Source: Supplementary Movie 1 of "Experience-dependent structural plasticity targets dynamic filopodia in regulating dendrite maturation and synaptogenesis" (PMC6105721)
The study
The authors image ventral lateral neurons (LNvs), projection neurons of the Drosophila larval visual circuit whose dendrites receive input from the larval photoreceptors. They examine dendrite behaviour, synapse formation and dendrite size during larval development, under different light conditions and after genetic changes.

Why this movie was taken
It is part of the basic description of the dendrites in a young larva, 48 h after egg laying (2nd instar), with no experimental treatment stated. A single LNv in an intact brain explant carries the membrane marker CD8:GFP, shown in white on black (hs-flp; pdf-Gal4; UAS-FRT-CD2-stop-FRT-CD8:GFP). The marker outlines cell shape; it does not report activity or synapses. There is one panel, showing the soma and dendrites. Each frame is a maximum intensity projection of a two-photon z-stack, 1 min apart; the clock at top right runs from 1m to 10m. The ten images are played twice, so the jump from 10m back to 1m is a replay. Scale bar 5 µm (printed in the first frame).

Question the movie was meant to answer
Do the dendritic branches of a young LNv change over ten minutes, and if so, where and how?

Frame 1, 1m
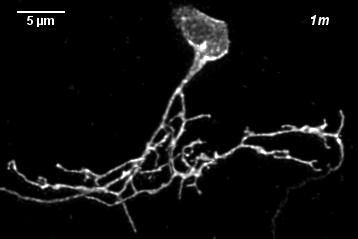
This ventral lateral neuron is a projection neuron of the larval visual circuit: its dendrites collect input from larval photoreceptor axons in the optic neuropil, and its axon carries the signal into the central brain. As in most insect neurons, the soma sits apart and sends out a single primary neurite from which the arbor arises. CD8:GFP marks this one cell's membrane, so the photoreceptor partners are present but unseen.

At 48 h the neuron already has a branched but sparse arbor. The neurite forks a few micrometres below the soma, and its branches spread to both sides, carrying short side twigs, hooked or forked tips and small swellings. A long, smooth, nearly twigless process leaving the field beside the left-hand branches is probably the axon; the faint thread beyond the right-hand branches is harder to assign. Some apparent loops are probably branches overlapping in projection.

In other young neurons, actin-rich terminal filopodia extend and retract within minutes, sampling for partners, while microtubule-supported main branches persist. The bare, unbranched twigs here, such as the one pointing away from the upper arbor and the straight one below it, are candidates for such exploration. One frame cannot show whether they are growing, shrinking or stable; the next nine minutes test that.

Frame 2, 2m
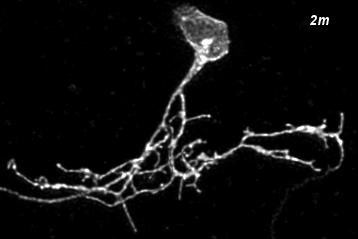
Over this first minute the neuron keeps its framework and adjusts only fine twigs. The neurite, its fork, the main branches and the probable axon hold their positions, so a branch that shortens is doing so locally rather than being carried by drift of the brain.

The clearest change is on the upper right-hand branch, where the small hooked side twig pulls back by roughly half a micrometre. On the branch below it, a short spur reaches slightly farther back toward its parent and now seems to meet it, though projection could close that gap. Retraction and extension on neighbouring branches would suggest that each tip sets its own balance, probably between actin assembly and disassembly.

The two bare twigs singled out as exploratory candidates barely change length, so thinness alone does not predict motility. The brightest spot in the soma also shifts, possibly CD8:GFP in moving secretory membranes, but different z-sampling could explain it.

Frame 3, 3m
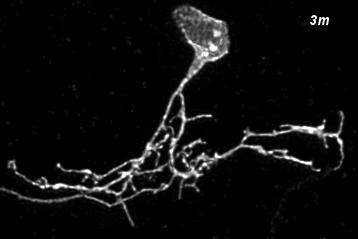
The neuron keeps remodelling its fine twigs, and individual twigs now reverse direction. The hooked side twig on the upper right-hand branch, which retracted in the previous minute, extends again by about half a micrometre along its parent, and a small bump appears on the same branch nearer the soma, possibly a new filopodium starting. A retraction here is therefore not a commitment to pruning. Probably the balance of actin assembly and disassembly at the tip flips within a minute. On the lower right-hand branch, by contrast, a small prong near the tip has now been drawn in almost completely.

The straight bare twig below the arbor shortens from its tip by about 0.6 µm while its base stays put, so this candidate is motile after all, although it held still a minute earlier. The one beside the upper arbor keeps its length. In the crowded centre, a ring-like curl opens, suggesting that its twigs were touching or overlapping rather than joined.

The neurite and main branches hold their positions. In the soma, the bright internal membrane spots rearrange again, which fits organelle movement, though z-sampling could contribute.

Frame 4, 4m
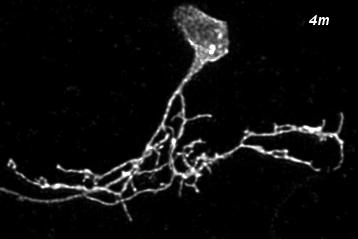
The neuron turns last minute's bump on the upper right-hand branch into a real protrusion: it lengthens outward as a short spur, which supports its reading as a new filopodium. The hooked side twig keeps extending back along the same branch, and the two now appear to meet, closing a narrow loop. Sister dendrites in many neurons repel on contact, so the coming minutes may show whether these twigs touch and withdraw or merely overlap in depth.

Farther out on that branch, a thin twig collapses to a small irregular knob at its base, while the upright twigs near it persist. Growth and loss therefore coexist on one branch, consistent with local actin control rather than a signal driving the whole arbor one way. The straight bare twig below the arbor shortens again, so its retraction continues over two minutes, whereas the one beside the upper arbor holds. A small spur also emerges in the crowded centre. The main branches keep their layout.

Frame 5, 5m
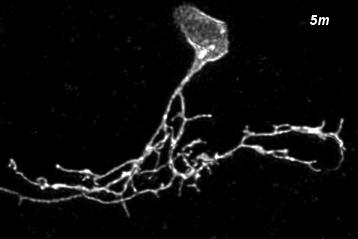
The neuron now adds short protrusions at several separate sites. The most striking begins just before the far fork of the upper right-hand branch: a thin new strand, about 2 µm long, runs close beside the curved end branch, and its tip emerges on the far side as a small nub. The lower right-hand branch regrows the small prong near its tip that it had lost by 3m, and a spur appears beneath the long branch running left from the centre. These probably reflect local actin assembly pushing out membrane on established shafts, so growth is not confined to branch ends.

The probable axon also extends a short side spur from what was a slight bump. It is therefore not strictly twigless, though developing axons can make filopodia too, so its identity stays open.

Loss continues alongside: the most distal upright twig shortens by about 0.6 µm, the straight bare twig shortens for a third minute, and the knob left by the collapsed distal twig has almost merged into its parent. The hooked twig and its neighbouring spur remain close together, giving no sign of rapid contact repulsion. The main branches persist, while the soma's brightest membrane spot now lies nearer the neurite exit, possibly through organelle movement.

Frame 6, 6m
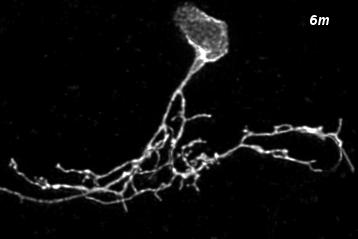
The neuron drives last minute's new strand into its largest protrusion so far. At the far end of the upper right-hand branch, the strand lengthens from about 2 µm to a little over 4 µm within one minute: it runs beside the curved end branch, crosses it in projection and reaches nearly 3 µm beyond it as a straight, unbranched process. Its form and speed, more than 2 µm per minute, suggest a filopodium driven by rapid assembly of bundled actin. A process merely swinging into the imaged depth is less likely, because its base stays in place and its tip was already showing beside the same branch a minute ago.

Nearby on the same branch, an upright twig retracts by about 0.6 µm to a stub while the more distal one persists, so even close neighbours behave independently. A straight twig beneath the crowded centre shortens by a similar amount, and the small spur that emerged there at 4m draws back.

The spur beneath the long leftward branch lengthens, but the one on the probable axon shrinks almost to a bump. The straight bare twig shortens for a fourth minute. The hooked twig's loop remains closed, again giving no sign of contact repulsion, and the main branches persist.

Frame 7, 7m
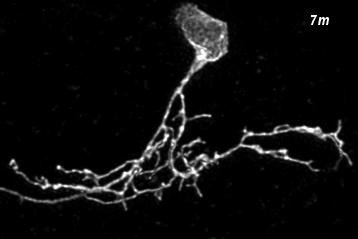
The neuron already begins to draw back the long process it extended last minute. This process has shortened by about 0.7 µm, and its once straight shaft is now kinked where it leaves the curved end branch, as if fast outgrowth has given way to retraction and buckling. Extension of that size evidently does not mean the new process has stabilised.

Elsewhere, the neuron is still exploring. A forked twig below the crowded centre lengthens its outer arm by about 0.6 µm, while the short side prong it has carried since the start persists. The prong near the tip of the lower right-hand branch withdraws again, so it has now been lost, regrown and lost within six minutes. The spur beneath the long leftward branch changes from a straight rod to a small triangular loop, perhaps a second filopodium meeting the first or membrane spreading between them.

The straight bare twig nearly stops shortening. The hooked twig's loop narrows, and the free tip of its neighbouring spur, which had stood out beyond the meeting point, is no longer seen. Main branches persist. New bright beads on the neurite could be membrane cargo in transit, but z-sampling could also produce them.

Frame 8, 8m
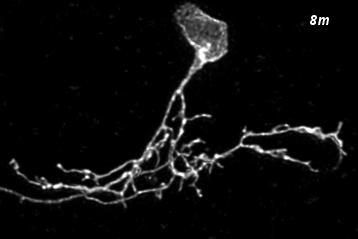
The neuron withdraws much more of the long process: it loses over a micrometre in this minute, leaving about 2.5 µm, most of it still lying beside the curved end branch, with only a short stub showing beyond it. The kinking seen last minute was therefore an early sign of retraction, probably as its actin core disassembled or lost tension. The upright twig close by persists, so the collapse is local.

As this process is lost, the neuron protrudes elsewhere. Where the right-hand trunk leaves the crowded centre, a small upward spur shrinks and two twigs emerge on the opposite side within the minute, the longer already over a micrometre long. Fresh filopodia can therefore start from an established trunk, not only from young tips. The twig below the centre keeps its reach but bends and gains a knobbed, forked-looking tip. Within the centre, a short stub on the curl stretches toward the neighbouring main trunk.

The hooked twig's loop stays closed, and the main branches hold. The neurite's bright beads have moved or gone, with one bright spot now at the fork, which fits cargo movement but does not prove it.

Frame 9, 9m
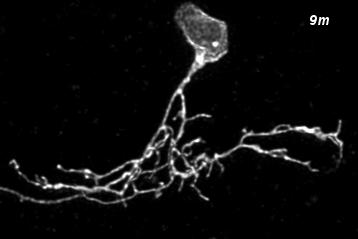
The neuron now extends several twigs on one side of the arbor while clearing away failed ones elsewhere. The twig below the crowded centre, bent and knobbed a minute ago, straightens and reaches about 0.8 µm farther. Its tip probably resumed actin assembly, so bending does not always foretell collapse as it did for the long process. The two new twigs at the base of the right-hand trunk both lengthen, making them more than one-minute flickers.

The long process no longer shows beyond the curved end branch, but it is not wholly gone: about a micrometre persists as a thin strand alongside that branch, so it has shrunk back along its own path toward its base. The spur where the upper right-hand branch begins shrinks to a knob, and the triangular loop beneath the leftward branch condenses to a small clump.

In the centre, one short twig on the curl now reaches the neighbouring main trunk, while a thin curved twig has drawn back from the branch below it; either contact could be only apparent in projection. The main branches, the upper bare twig and the hooked twig's loop persist. In the soma, a compact bright spot separates from the signal at the neurite exit, possibly a membrane organelle.

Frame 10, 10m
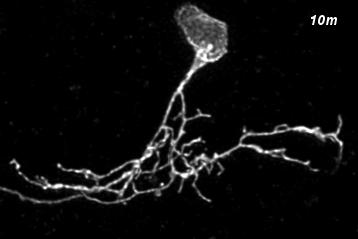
The neuron now starts a new branch on a twig that had seemed almost inert. The bare twig beside the upper arbor, nearly constant in length for nine minutes, sprouts a short side spur midway along its shaft, making a small Y. A stable tip therefore does not mean a quiescent shaft: probably a local patch of actin assembly pushed membrane outward. A small triangular bump also appears on the parent dendrite below it, possibly another filopodium starting.

The distal upright twig on the upper right-hand branch, which had shortened since 4m, regrows by about half a micrometre, while the remnant of the long process beside it shrinks to under a micrometre. The straight bare twig below the arbor is nearly gone, having lost almost all of its 3.4 µm. One of the two new trunk twigs becomes hooked; the other now meets a spur from the crowded centre, forming a small V. There too, the thin curved twig again reaches the branch below, so that apparent contact is lost and regained within minutes. Bright membrane near the neurite exit spreads into curved strands, perhaps rearranging organelles.

Over these ten minutes, the main branches persisted while fine twigs extended, retracted and reversed independently, at both shafts and tips. Whether this exploration finds photoreceptor partners cannot be seen with CD8:GFP alone.

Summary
This larval LNv collects photoreceptor input through dendrites that hang from a single neurite. CD8:GFP outlines its membrane only. Over ten minutes the neuron kept its neurite, forks and main branches while fine twigs grew, shrank and reversed.

A straight twig below the arbor, 3.4 µm long at 1m, lost about 0.5 to 0.7 µm per minute from 2m to 6m and was nearly gone by 10m. A bump on the upper right-hand branch at 3m became a spur by 4m and formed a loop with a hooked twig. Near that branch's far end a new process, about 2 µm long at 5m, reached a little over 4 µm at 6m, kinked at 7m and shrank back along its own path, leaving about 1 µm at 9m and slightly less at 10m. A prong on the lower right-hand branch was lost by 3m, regrown at 5m and lost again by 7m. From 6m to 10m a twig below the centre lengthened, from 8m new twigs grew from the right-hand trunk, and at 10m the bare upper twig sprouted a side spur.

Neighbouring twigs behaved independently, probably through local actin assembly over stable, microtubule-supported shafts. Such probing could find axon partners, but no partner is visible.

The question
Yes: this neuron's dendrites change within ten minutes, mainly in fine terminal twigs and short spurs on existing shafts, while the main branches persist. Twigs extend, retract, reverse, bend, appear and disappear, at rates from a fraction of a micrometre to more than 2 µm per minute. Frames 2m to 6m show the straight twig's main retraction, 5m to 9m the growth and withdrawal of the long process, and 8m to 10m new growth.

The movie answers whether and where clearly for this cell, and how only at the level of shape. It cannot show actin, synapses or purpose. One explanted neuron cannot establish typical rates, and projection obscures the crowded centre and shortens measured lengths.

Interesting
First, the loop between the hooked twig and its neighbour persists from 4m to 10m. Sister twigs may tolerate contact, or may only overlap in depth; confidence is low. In other fly central neurons the need for Dscam1 in dendrite spacing depends on neuron type (PMC9417601). Inspecting single z-planes, or comparing Dscam1 mutants, would test this.

Second, the parent dendrite near the straight twig is sharply bent from 1m to 3m but more smoothly curved from 4m, soon after the twig starts to shorten. The twig or an attachment may have held it under tension. The shape change is clear, the cause speculative. Laser-cutting a twig and watching for recoil would test it.

Third, the faint thread that continues from the curved right-hand end branch weakens steadily and is almost gone from view by 6m. The end of that branch dims too, while the soma and left-hand branches stay about as bright. This favours thinning or a shift out of the imaged depth over uniform bleaching, but retraction is possible. Its identity is uncertain. A deeper stack with a second membrane label and axon and dendrite markers would decide.

